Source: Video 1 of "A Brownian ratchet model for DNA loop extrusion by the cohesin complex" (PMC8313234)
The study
The authors combine structural modelling, FRET, single-molecule imaging and computer simulation to ask how cohesin, a ring-shaped ATPase complex, interacts with DNA. Proteins are from fission yeast (S. pombe).

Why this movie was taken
It is a single-molecule test in vitro, with no cells. One λ-phage DNA molecule (48.5 kbp) is attached by both ends to the cover glass of a microfluidic flow cell and stretched sideways by continuous buffer flow (15 µl/min). Purified cohesin (5 nM), cohesin loader (10 nM) and ATP (5 mM) are in the buffer. The orange signal is Sytox Orange, which stains DNA; the proteins are not seen directly. Single panel, TIRF microscopy, room temperature. Images were taken at two per second, but no clock is printed and the file may repeat frames, so elapsed time is uncertain. The tether points and flow direction are not labelled. Scale bar 1 µm (white, lower right).

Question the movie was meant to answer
Does the shape or the distribution of signal along the tethered DNA change in the presence of cohesin, its loader and ATP, and if so where, how and how fast?

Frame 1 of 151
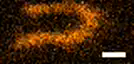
The system is one λ DNA molecule exposed to purified fission yeast cohesin, its loader and ATP. Cohesin's SMC subunits, Psm1 and Psm3, are long coiled-coil arms joined at a hinge, with ATPase heads bridged by the kleisin Rad21. The loader, Mis4-Ssl3, helps cohesin grip DNA and stimulates its ATPase. In other work, cohesin entraps DNA topologically to hold sister chromatids together, and human cohesin with its loader NIPBL reels DNA into growing loops. The experiment asks whether the fission yeast complex reshapes this DNA. Gathering DNA into a loop should concentrate Sytox Orange at one spot while thinning or shortening the rest.

At this point the DNA is an open U with no obvious compaction. Its two arms end about 1.3 µm apart, probably at the tethers, and flow probably pushes the middle into the bend away from them. The traced path is only about 7 µm, against roughly 16 µm of contour for 48.5 kbp, so the DNA is slack and under low tension, which would let a weak motor gather it. Thermal fluctuation probably contributes to the broad, blurred arms. Sytox signal is grainy but fairly even, with no dominant focus. Cohesin is unlabelled, so whether any is already bound cannot be told.

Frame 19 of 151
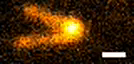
The slack DNA is fluctuating strongly at its free bend and has now gathered there into one compact focus, but this is not yet evidence of a lasting cohesin-made loop. Sytox signal has crowded at the bend several times, each time lasting no more than a few frames. Once, almost at the start, the arms came together behind a dense end. Each time the DNA spread back along the curve and reopened into a U, so its two strands were not being held. In the last step the bend pulled back toward the tethers by about 0.6 µm and formed the brightest focus so far. The arms converged into a V that now meets about 1.6 µm from the tethers, nearer than in any earlier frame, while their outer ends stayed in place.

Repeated reversal fits a low-tension polymer whose middle coils and uncoils by thermal motion against the flow. Cohesin might instead be briefly bridging the two arms where they meet, or starting a loop, with the earlier clusters having slipped. The bend may also brighten by dipping closer to the glass, where TIRF excitation is stronger, so brightness alone does not measure DNA gathered. Arms that keep meeting this close to the tethers, even after the focus loosens, would favour cohesin.

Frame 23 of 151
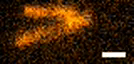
The compact focus does not persist, yet the two arms keep meeting close to the tethers, so something about the fold outlasts the cluster. The Sytox focus first rides about 0.6 µm away from the tethers and dims. It then swings back by slightly more as a broader patch, and finally spreads into a diffuse wedge with no bright core. The outer ends stay anchored throughout.

This in-and-out motion is probably thermal fluctuation of slack DNA in flow. In the last step the core fades while the total Sytox signal hardly changes, so the cluster mainly uncoils there. Some DNA had probably already lifted out of the TIRF field during the swing back, when the total fell by about a tenth.

The arms still meet only about 1.3–1.6 µm from the tethers, and the open U, whose bend began 2 µm or more away, has not returned. A small cohesin-held loop or bridge, with its slack DNA spreading and recoiling beyond it, is therefore possible, but a few frames cannot exclude chance crossing of slack strands.

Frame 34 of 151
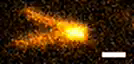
The DNA gathers at its free bend again, and this time the cluster is present throughout. The Sytox focus reforms soon after the loosening, then stays at the bend while swelling, dimming and swinging by up to about 0.8 µm between images. It ends about as bright as its earlier peak, as an elongated core about 0.8 µm long. The earlier loosening was therefore a pause or slip rather than a permanent loss of compaction.

The arms offer some independent support: at the end they are thinner and straighter and merge ahead of the core, turning the V into a Y. That would fit slack DNA being drawn into the cluster, probably by cohesin forming a loop or bridging the arms where they meet. Their meeting point moves back and forth between about 1.4 and 2 µm from the tethers, however, and the cluster's brightness rises and falls rather than climbing steadily, so continuous reeling is not shown. Flow pressing the arms together, or the bend dipping closer to the glass in TIRF, could add to the last jump.

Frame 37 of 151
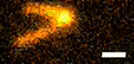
The cluster now moves as a unit while the DNA around it changes shape, the best sign so far that its DNA is held together. The arms first spring apart, so they meet about 2 µm from the tethers, with the Sytox focus still at the bend, slightly dimmer and drawn out along the upper arm. The focus then swings about 0.9 µm back and toward the upper tether, becoming rounder but no brighter. The outer ends barely move, and both arms shorten as the cluster comes in.

That fits more slack being gathered into a loop or cluster, probably by cohesin, but a single backward swing could also be thermal recoil against the flow, with some DNA out of the TIRF field. The merged arms of the Y came apart again in one step, so that contact was either brief or only apparent. If the arms stay short when the cluster next swings out, active shortening becomes more likely.

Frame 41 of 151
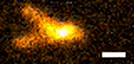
The clustered DNA stretches and recoils with its slack but stays together, and by the end the cluster is denser than at any earlier point. The Sytox focus first slides about 0.8 µm away from the tethers, dimming and drawing out as the free end runs over 1 µm outward. In the last step it comes back by a similar distance and shifts toward the lower tether, now with an intense core inside a body about 1.5 µm long.

The backward swing I noted before was therefore mostly elastic recoil, not active shortening. The new sign is that the arms join nearer the tethers: with the free end as far out as it was in the early U, they meet at about 1.6 µm, and after the recoil only about 1–1.3 µm of each arm is separate. That fits DNA being taken from the arms, probably by cohesin enlarging a loop or bridging the arms at their base. The core brightened abruptly, however, so DNA entering the TIRF field probably contributes. Arms that stay short would favour cohesin.

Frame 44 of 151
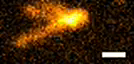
The cluster survives another swing of the slack DNA, but the very short arms of the last recoil do not last. At first the Sytox focus holds its position and keeps a large, intense core, while its near end draws away from the tethers and the arms lengthen to about 1.5 and 1.7 µm. Part of that one-step shortening was therefore slack crumpled at the base of the cluster. The arms do not return to the 2 µm or more seen when the DNA was an open U, however, so not all of the change is undone.

In the last step the cluster swings about 0.6 µm, mainly toward the upper-arm side, and its core dims and spreads. This straightens the lower arm to about 1.8 µm and leaves the upper one broad, bowed and patchy, as expected when a fluctuating cluster shifts slack between anchored arms. The dimming could be loosening or movement out of the TIRF field. Persistence through these swings fits a cohesin-held loop or bridge; whether it is growing needs comparison of the arms at equal stretch.

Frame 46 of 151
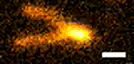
The clustered DNA swings back across the flow and tightens again, so the loosening seen in the last note was reversible and the cluster has held together. The Sytox core moves about 0.7 µm, mostly toward the lower-arm side and slightly away from the tethers, in a single step after a repeated frame. It ends compact and intense, with a tapered base where both arms join.

The upper arm changes most: its broad, patchy bow becomes a narrow strand about 1.7 µm long, close to the lower arm's 1.9 µm. The swing probably pulled its slack straight, though some of that DNA could have entered the cluster. The free end moves about half a micrometre outward in the same step, so stretching by flow is enough to explain the longer arms, and this swing neither shows nor excludes reeling. A growing loop need not pull its far edge back either, because flow would extend it. A cohesin-held loop or bridge at the base, carried by thermal motion and flow, fits best so far, although DNA settling nearer the glass could add to the brightening in TIRF.

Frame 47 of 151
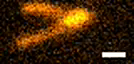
The clustered DNA swings back across the flow as one body, about 0.7 µm toward the upper-arm side in a single step, so it remains held together while its slack arms let it move sideways. The lower arm is pulled out to about 2.1 µm and thins toward the junction, while the upper arm stays near 1.7 µm but becomes broader and brighter, probably because its slack is relaxing. The outer ends barely move, and the cluster's far edge stays about as far from the tethers.

The Sytox core loses its intense peak and becomes a more even, grainy body about 1 µm long. In these latest swings, the cluster dims toward the upper-arm side and brightens toward the lower, so I would no longer read the last brightening as clear tightening. Changing height in the TIRF field, blur during movement or loose coils opening could all contribute. Persistence still fits a loop or bridge held by cohesin, but this swing gives no evidence of reeling.

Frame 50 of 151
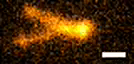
The two arms of the DNA now join nearer the tethers although the free end is no less extended, the first clear hint that DNA has moved from the arms into the clustered part. The upper arm goes from about 1.6 to 1.2 µm and the lower from about 2.1 to 1.6 µm, while the tip ends slightly further out. Cohesin enlarging a loop, or bridging the arms closer to their ends, would do this; two steps are still few, and thermal slack could briefly bring the strands together.

The cluster meanwhile drifts about 0.5 µm toward the lower-arm side and rearranges inside. The Sytox core first brightens as a compact body about 1.1 µm long, then draws out, with its densest part at the free end and a dimmer tail reaching back to where the arms join. Flow is probably extending loosely held coils or a loop, with slack collecting at the tip, where tension is lowest. A single rigid clump would not stretch this way.

Over the frames so far, the core is brightest when it is pulled back rather than when it lies to one side, so crowding of coils explains brightness better than sideways position.

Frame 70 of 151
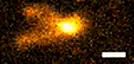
The DNA keeps its arms joined near the tethers while the part beyond cycles between stretched and compact. It first draws out into a dim, fairly even stem about 2.5 µm long. It then snaps back by about 0.7 µm into an intense core, and reaches nearly its previous extension again. It swings toward the upper-arm side and then the lower before shortening, ending as a dense core about 0.9 µm long.

Through all of this the arms meet about 1.0–1.5 µm from the tethers, nearer than the 1.4–2 µm typical while the cluster was first settling. They do not spring apart again, so the gain of the last note has held, although this interval adds little to it. A cohesin-held loop or bridge, larger than before, explains this better than passing slack, which should soon reopen.

The strongest cores occur when the cluster is pulled back, whereas its furthest swing toward the lower arm is only moderately bright. Crowding of coils as the slack recoils explains this best, although depth in the TIRF field may contribute. The arms end faint, broad and patchy, as expected of slack strands moving under low tension.

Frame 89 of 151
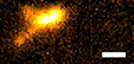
DNA passes from the arms into the folded part in this interval, as expected if cohesin is enlarging a loop, although each step is noisy. Early on the cluster spreads into a dim body in which the strands meet at a neck and splay apart beyond it, showing that the far part is a loose loop rather than a solid clump. With the free end similarly extended, the separate arms are then about 1.3–1.5 and 1.6–1.8 µm long. By the last extended phase they are only about 0.9 and 1.3 µm. Both arms give up length. Progressive bridging of the strands, or flow pressing them together, could produce the same movement.

On top of this the DNA recoils and stretches. It condenses, loosens, swings toward the upper-arm side as a bright bar, and extends again as a dim body. It then snaps back about 1 µm and ends crumpled into an intense Sytox core close to the upper tether, with a broad sheet of signal in place of the upper arm. That last shortening is probably mostly elastic recoil and should partly reverse.

The bright states are the retracted ones and the dim states the extended ones, so crowding of coils, more than depth in the TIRF field, sets the core's brightness here.

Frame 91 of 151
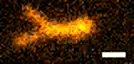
The cluster drawn up against the upper tether opens out again in a single step, after a repeated frame. Its far end runs about 1.1 µm away from the tethers, and the intense Sytox core spreads into a stem about 2.2–2.5 µm long, with only a modest bright patch at the tip. The upper arm reappears as a separate strand, so the most extreme shortening was slack crumpled by recoil.

The gain made before that recoil survives, however. The two arms now join only about 1 µm from their outer ends, about where they did in the last extended states and well inside where they joined when the cluster first formed. The stem is probably both strands of a loop lying side by side, drawn out by flow. Counted that way, the total path is near the initial 7 µm, as expected, because moving DNA from arms to loop does not remove it.

Cohesin could be holding a large loop at its base or bridging the strands along the stem, but flow could also bring them closer than the microscope resolves. A junction that stays near the tethers through further swings would favour cohesin.

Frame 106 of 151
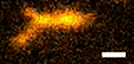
The DNA stays folded together throughout this interval: its arms remain merged into a stem even as it swings, recoils and stretches, and it never reopens into a U. A cohesin-held loop becomes more plausible than when the Y shape was fleeting, although flow pressing the strands together could also maintain it.

The junction wanders over about 0.5 µm but ends nearer the tethers, leaving roughly 0.7 µm of upper arm and 1.2 µm of lower arm, against about 1.0 and 1.3 µm at the start with the tip about equally far out. A single fixed loop base therefore fits poorly. A loop still taking up DNA in small, reversible steps, or contacts that slide or change, fit better.

The stem contracts into an intense core, then extends again to about 2.5 µm, so its own shortening is elastic. The Sytox signal ends dense mid-stem and near the junction, with a faint tip beyond. This weakens my earlier idea that slack simply collects at the tip; cohesin may hold clusters along the stem, though a tip lifted out of the TIRF field would also look faint.

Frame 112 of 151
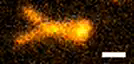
The two arms of the DNA stay joined into one stem through another recoil and stretch, but the DNA inside the stem rearranges freely. First the tip snaps back about 0.6 µm and the Sytox signal packs into a short, somewhat brighter bar. The stem then re-extends as a dim body nearly 1 µm wide, before a dense cluster reforms at the free end and lasts to the end of the interval.

That broad phase suggests that the strands beyond the junction can spread apart, as in a loose loop, so cohesin is unlikely to be zipping them tightly along their whole length. Fewer contacts, perhaps near the base, would fit better, although coils lifting and blurring in the TIRF field could look similar.

The final cluster at the tip revives the idea that slack gathers there, which I had weakened. The upper arm ends longer, about 0.9 µm, while the lower stays near 1.2 µm. A little DNA has therefore returned from stem to arm, or the upper arm has been pulled straighter. No new uptake is seen here, but the arms remain short.

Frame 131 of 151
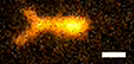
The DNA stays joined into one stem while its free end opens and condenses repeatedly, which increasingly suggests contacts near the base holding a loose loop. The stem first draws out to about 3 µm, its longest so far, as a dim, wide-ended body. Later the far end splays again into a fan about 1 µm wide, yet the strands remain together at the junction, in a brighter Sytox patch. Cohesin bridging there would explain this, although two overlapping strands would also brighten the patch. The fan soon regathers into a dense core set back from the tip, so this is breathing of slack DNA rather than lasting compaction.

The junction wanders outward when the stem is stretched or swings aside, but ends about 0.2 µm closer to the tethers. Both arms are now slightly shorter, about 0.7 and 1.1 µm, so slack passing from one arm to the other cannot explain it alone. Cohesin may still be feeding the loop slowly, or contacts may be sliding toward the tethers; flow or crumpled slack could do the same over so small a distance.

The tip ends about as far out as before. That does not count against reeling, because loop growth and progressive joining of strands would both lengthen a flow-extended stem.

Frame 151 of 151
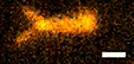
The DNA ends the movie still folded into a stem, with its two strands held together near the base while the far part breathes. The junction slips about 0.3 µm away from the tethers twice, each time as the stem is stretched, and returns. The arms end about 0.7 and 1.2 µm long, almost as they began, so uptake of DNA has nearly stopped. A Sytox patch stays about half a micrometre beyond the junction and travels with it, as expected if cohesin holds the strands there, although overlapping strands would also brighten it.

A plateau is what a weak motor should reach on tethered DNA. In other work, human cohesin's loops shorten the DNA outside them until its tension reaches the stall force, about 0.15 pN (PMC10132984). Here the arms are close to the shortest that tethers 1.3 µm apart allow, so such a limit is plausible, but tension was not measured.

The dense cluster near the free end moves outward, recoils, then spreads in the final step into a broad, dimmer end, so its coils remain loose.

The lasting change is from separate arms to a long folded stem. With the free end similarly extended, the arms have fallen from more than 2 µm each to these lengths. Loop growth by cohesin, probably including extrusion, fits this well. With the protein unseen and no cohesin-free comparison here, bridging or flow cannot be excluded.

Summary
One slack λ DNA, held at both ends and bowed out by flow, goes from an open U to a long stem with two short arms, in the presence of unseen cohesin, loader and ATP. Every third step in the file is a repeat, leaving 101 distinct images, or about 50 s at two per second if none were skipped.

Up to about frame 17, DNA gathers at the bend several times and reopens into a U. From frame 19 the arms meet nearer the tethers, and from about frame 25 a Sytox cluster usually marks the bend, swinging, stretching and recoiling. The meeting point then moves irregularly toward the tethers until about frame 106 and nearly levels off, while the far part keeps opening and condensing.

Two processes are superimposed. Free-end position varies almost independently from one image to the next, as expected of thermal motion in flow, and the cluster is brightest when pulled back. The shift of DNA from arms to stem accumulates over the whole movie.

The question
Yes, both shape and distribution change. With the free end similarly far out, the separate arms average about 2.2 and 2.5 µm in frames 1–23, 1.3 and 1.6 µm in frames 49–70, 0.9 and 1.3 µm in frames 91–112, and 0.7 and 1.2 µm in frames 133–151. The share of Sytox signal beyond the junction rises from about 0.4 to 0.8. If signal tracks DNA, that is roughly 20 kb, or about 0.4 kb per second on average, faster early and slower late. TIRF depth and the arbitrary edge of the bend make this only an order of magnitude.

The free end does not retreat overall, because flow extends the DNA beyond the junction as a double strand. Sideways flow is known to reveal loops this way (PMC7316503). Sustained, decelerating transfer of DNA from arms to stem fits loop growth by cohesin, probably extrusion, better than random slack motion. Progressive bridging, loop capture or flow pressing strands together remain possible without protein signal or a cohesin-free control.

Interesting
1. The junction moves back as well as forward, by about 0.3–0.5 µm (frames 91–151), often when the stem stretches. Cohesin may slip or change contacts, though stretching alone could do this. Confidence is low. Tracking labelled cohesin under different flows, with and without ATP hydrolysis, would test it.

2. A dense patch recurs about half a micrometre beyond the junction and travels with it (for example frames 97, 113, 128 and 151). It could mark cohesin holding the loop base, or overlapping strands. Confidence is high that the patch is real, low for its cause. Two-colour imaging of cohesin and DNA, with photobleaching steps to count complexes, would test it.

3. Both arms shorten by similar amounts (about 1.5 and 1.3 µm) while the far stem still splays into a fan (frames 71, 116 and 128). The loop may be fed from both sides and left unzipped, as cohesin does in interphase Xenopus extract (PMC7316503), but sliding at one contact could mimic this. Confidence is moderate. Markers at known λ sequences on each arm would show which side's DNA enters, and protein-free, loader-free or ATPase-mutant controls would show whether cohesin is needed.

4. Growth slows as the arms approach the tether spacing of about 1.3 µm. Rising tension may stall cohesin, as reported for human cohesin (PMC10132984). Confidence is low to moderate. Varying tether spacing and flow should shift the plateau.

